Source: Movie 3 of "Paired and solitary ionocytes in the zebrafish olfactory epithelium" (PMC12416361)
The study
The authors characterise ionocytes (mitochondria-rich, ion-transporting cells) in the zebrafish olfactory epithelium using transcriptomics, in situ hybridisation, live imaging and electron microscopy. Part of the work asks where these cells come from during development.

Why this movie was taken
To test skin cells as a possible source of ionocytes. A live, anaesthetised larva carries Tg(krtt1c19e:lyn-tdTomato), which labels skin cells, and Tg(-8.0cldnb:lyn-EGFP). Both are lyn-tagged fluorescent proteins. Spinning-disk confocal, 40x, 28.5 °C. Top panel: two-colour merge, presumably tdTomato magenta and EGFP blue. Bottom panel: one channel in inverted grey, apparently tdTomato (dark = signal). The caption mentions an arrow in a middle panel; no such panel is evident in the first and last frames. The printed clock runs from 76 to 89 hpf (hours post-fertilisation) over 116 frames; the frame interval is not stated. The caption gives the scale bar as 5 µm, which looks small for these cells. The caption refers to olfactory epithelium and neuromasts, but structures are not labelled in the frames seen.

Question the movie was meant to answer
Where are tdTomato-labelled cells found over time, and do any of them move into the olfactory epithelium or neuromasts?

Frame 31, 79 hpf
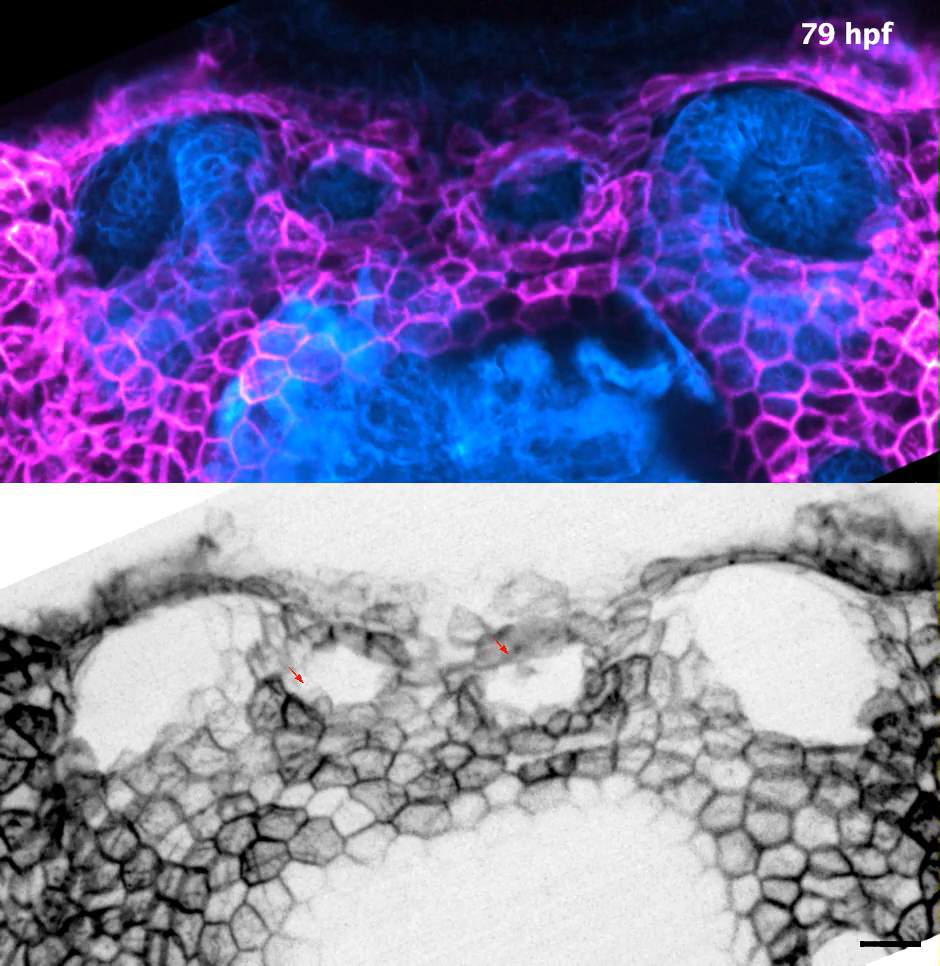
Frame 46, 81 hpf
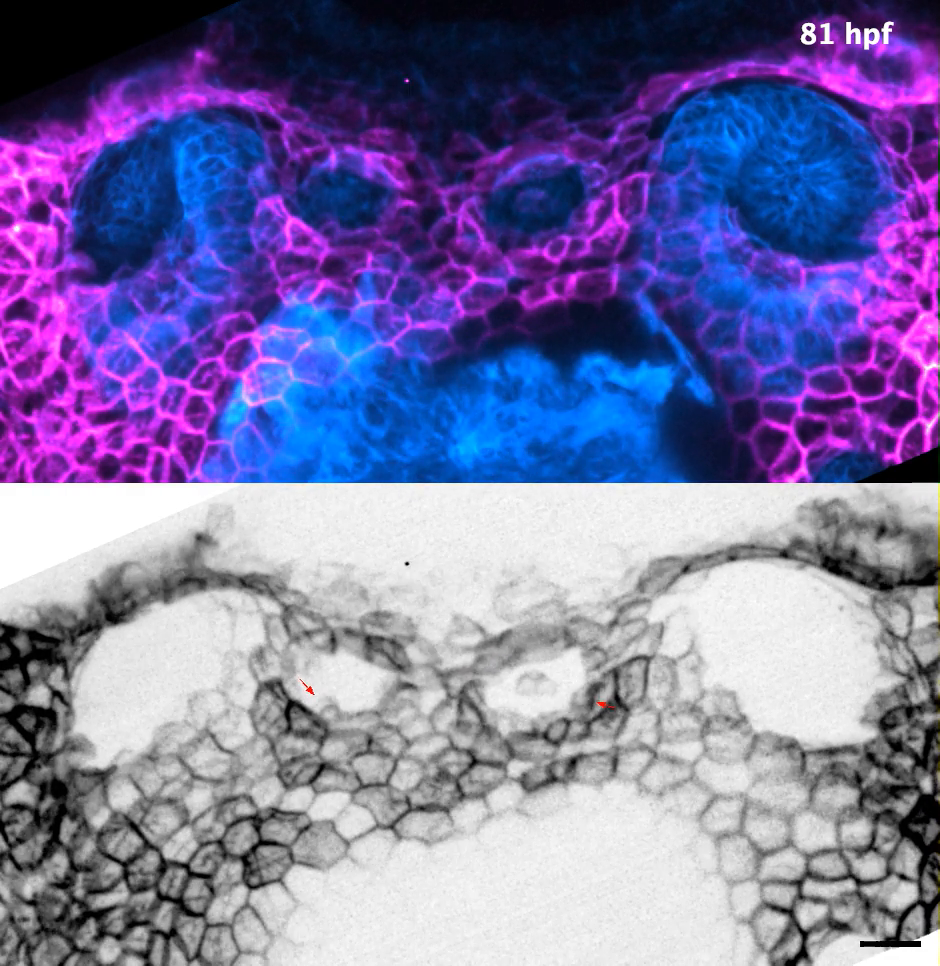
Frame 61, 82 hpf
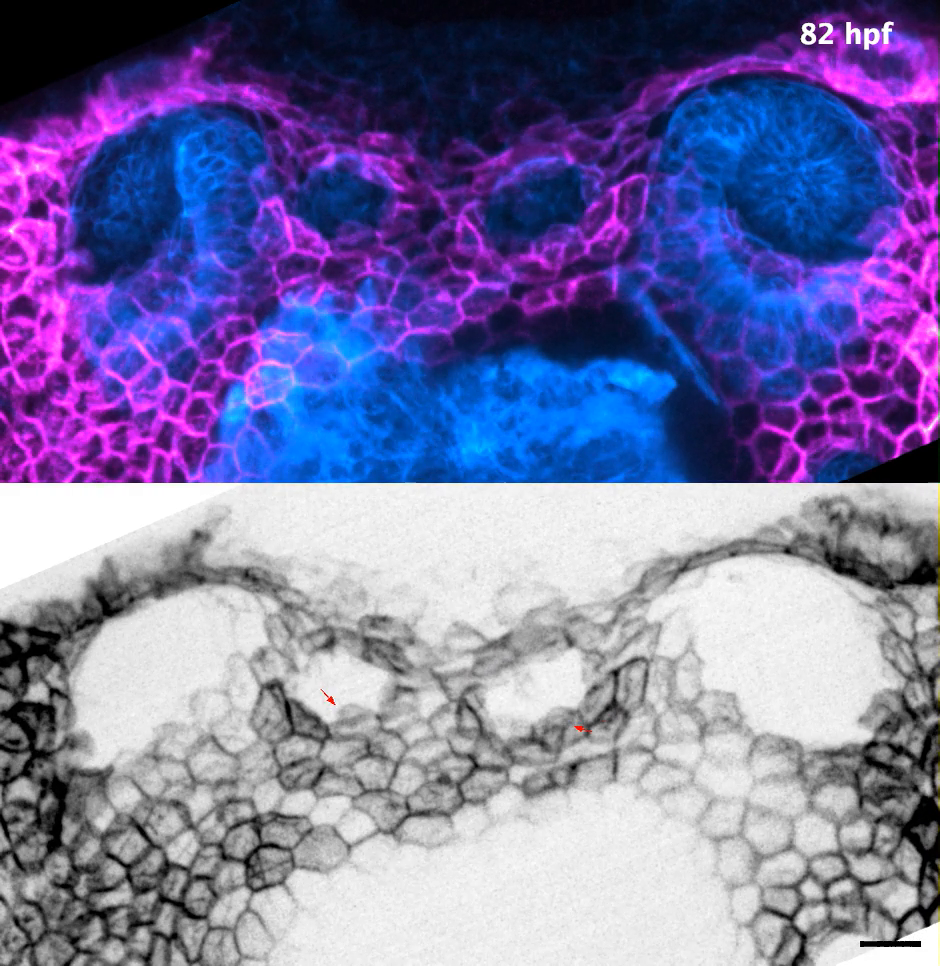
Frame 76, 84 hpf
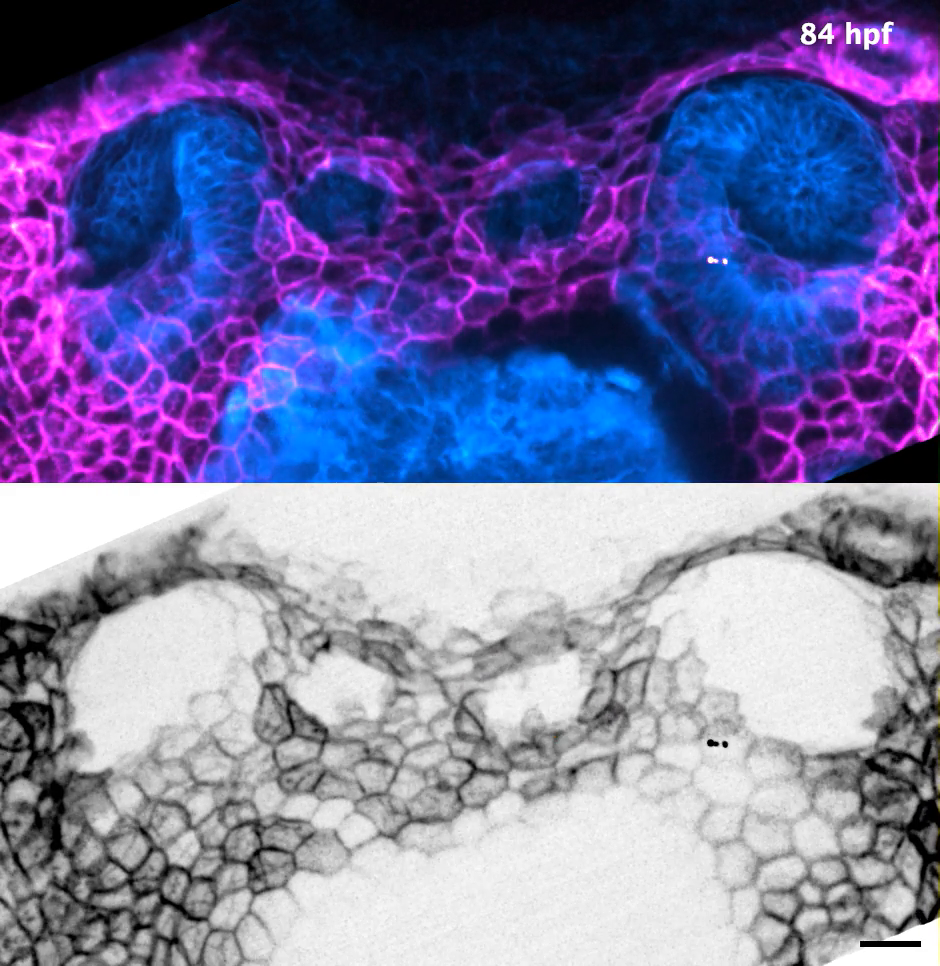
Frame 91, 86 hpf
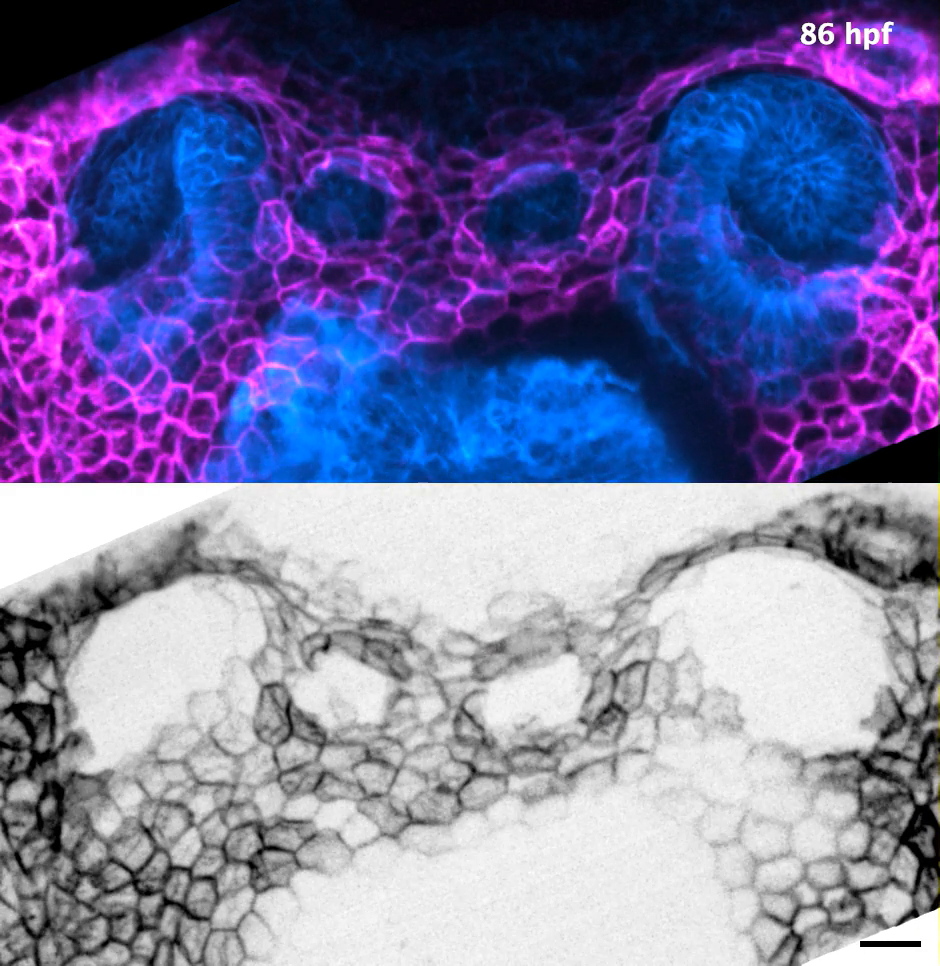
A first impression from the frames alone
Skin-derived cells follow mirror-image routes: from the pit-facing side, along the posterior rim, then into each neuromast. Seen: tdTomato-rich cells lie on the pit-facing (lateral) side of both neuromasts from the first frame. One labelled cell leaves each side at about 79 and 80-81 hpf and shifts medially along the posterior rim. Each raises a profile inside the posterior edge around 84 hpf. The notes record the routes separately but not their mirror symmetry or similar timing. Established: skin-derived precursors enter neuromasts as pairs that become ionocytes. Inference: a shared cue, tissue tension, or a polarity in organ contacts may set both the founder site and the entry site. One larva and two routes could coincide by chance, and the first body in the larger neuromast entered from the anterior rim instead.

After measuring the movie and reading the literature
Skin cells enter paired sense organs by mirror-image routes
In one zebrafish larva, two of three marked skin-cell invasions slid round matching edges of the left and right sense organs in mirror image, but the third, and one in another movie, took different routes, so a rule is not shown.

Neuromasts are small flow-sensing organs in fish skin. Skin cells beside them are known to divide, and the pair moves in and becomes ionocytes (PMC11528218). The source movie shows this near the nose, where no labelled skin cell entered the olfactory pits.

What would be needed to show a shared cue is mostly missing. Many paired organs and 3D tracks are not available, and the one testable repeat, Movie S4, did not follow the same route.

The observation itself largely holds. Two of three arrowed invasions in this larva, one per organ, travel from the pit-facing side along the lower rim. After drift correction and arrow masking, each gives a moving ridge in angle-time plots: left from about 54° to 122°, right from about 50° to 107°. Hand reading gives similar end angles. Nearby skin barely moves sideways, and static rims give vertical bands in the same plots.

Several results go against the first description. The left body already bulges inside the organ at about 79 hpf and travels in that state; only the right first projects near 84 hpf. The left then drifts back to 80-97°, so it does not stay at its entry angle. The early right route is weak in the deeper band, and a small doublet on that rim blurs into the moving fold, so the cell identity there is uncertain. The outer band shows little travel. 'Posterior' is also unsupported: the movie has no axis label, and the paper's labelled views have anterior or anteroventral at the bottom.

The rule fails beyond these two cells. The third arrowed body in the same larva enters from the opposite rim. In S4 the pair starts on the pit-facing side, swings one way, turns back and ends on the other side. Across both movies, pit-facing starts are 3 of 4 and the full route is 2 of 4. S5 has no neuromast. A still in Fig. S4 shows a body at a lower rim, but its larva and orientation are not stated.

I conclude that the movie shows the known invasion, with two mirror-like routes in one animal. Chance or a mild bias from local anatomy is the likeliest reason; no cause was tested. The source marks these cells but does not describe the geometry in what I read. The founding 2021 paper was not found, so earlier entry-site data cannot be excluded.

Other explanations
Main explanation about 0.8; the two following causes of symmetry take the rest.
1. A shared positional cue (organ polarity, pit contact, skin tension) sets start and entry. For: 2 matching arcs; pit-facing starts in 3 of 4. Against: full route in only 2 of 4, opposite-rim entry in the same larva, reversal in S4. About 0.12.
2. Symmetry only apparent because the right mover is several rim cells in turn. For: doublet and blurring at f59-66; weak deep signal at f40-55. Against: continuous shallow ridge from f57. About 0.06 as a full account; it could be true of the early right route without changing the cell process.
3. Drift, tissue flow or arrow artefact. Against: skin barely moves sideways, arrows masked, static rims give vertical bands in the same plots. About 0.02.
Not excluded: unarrowed entries hidden in depth.

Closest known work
PMC11528218 (opened, keyword passages) is nearest: a basal skin progenitor beside a neuromast divides and the pair invades, filmed at 3 dpf with cldnb:lyn-EGFP. Same process; no entry side or left-right comparison in passages read. PMC12416361 (source, opened): reports the invasion in this movie without geometry. Left as new: the matching arcs of two invasions in one larva. Peloggia et al. 2021, the original invasion paper, is cited by both but was not found in three searches and was not read; it may hold entry-site data.

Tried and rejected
Drift and tissue flow and arrow contamination were rejected. Entry of both bodies at 84 hpf was rejected for the left. Settling at a fixed final angle, stated in my first draft, was rejected by checks. Cavity area was threshold- and bleach-dependent and not used. The first angle-time script failed on plotting. The outer-rim band was uninformative.

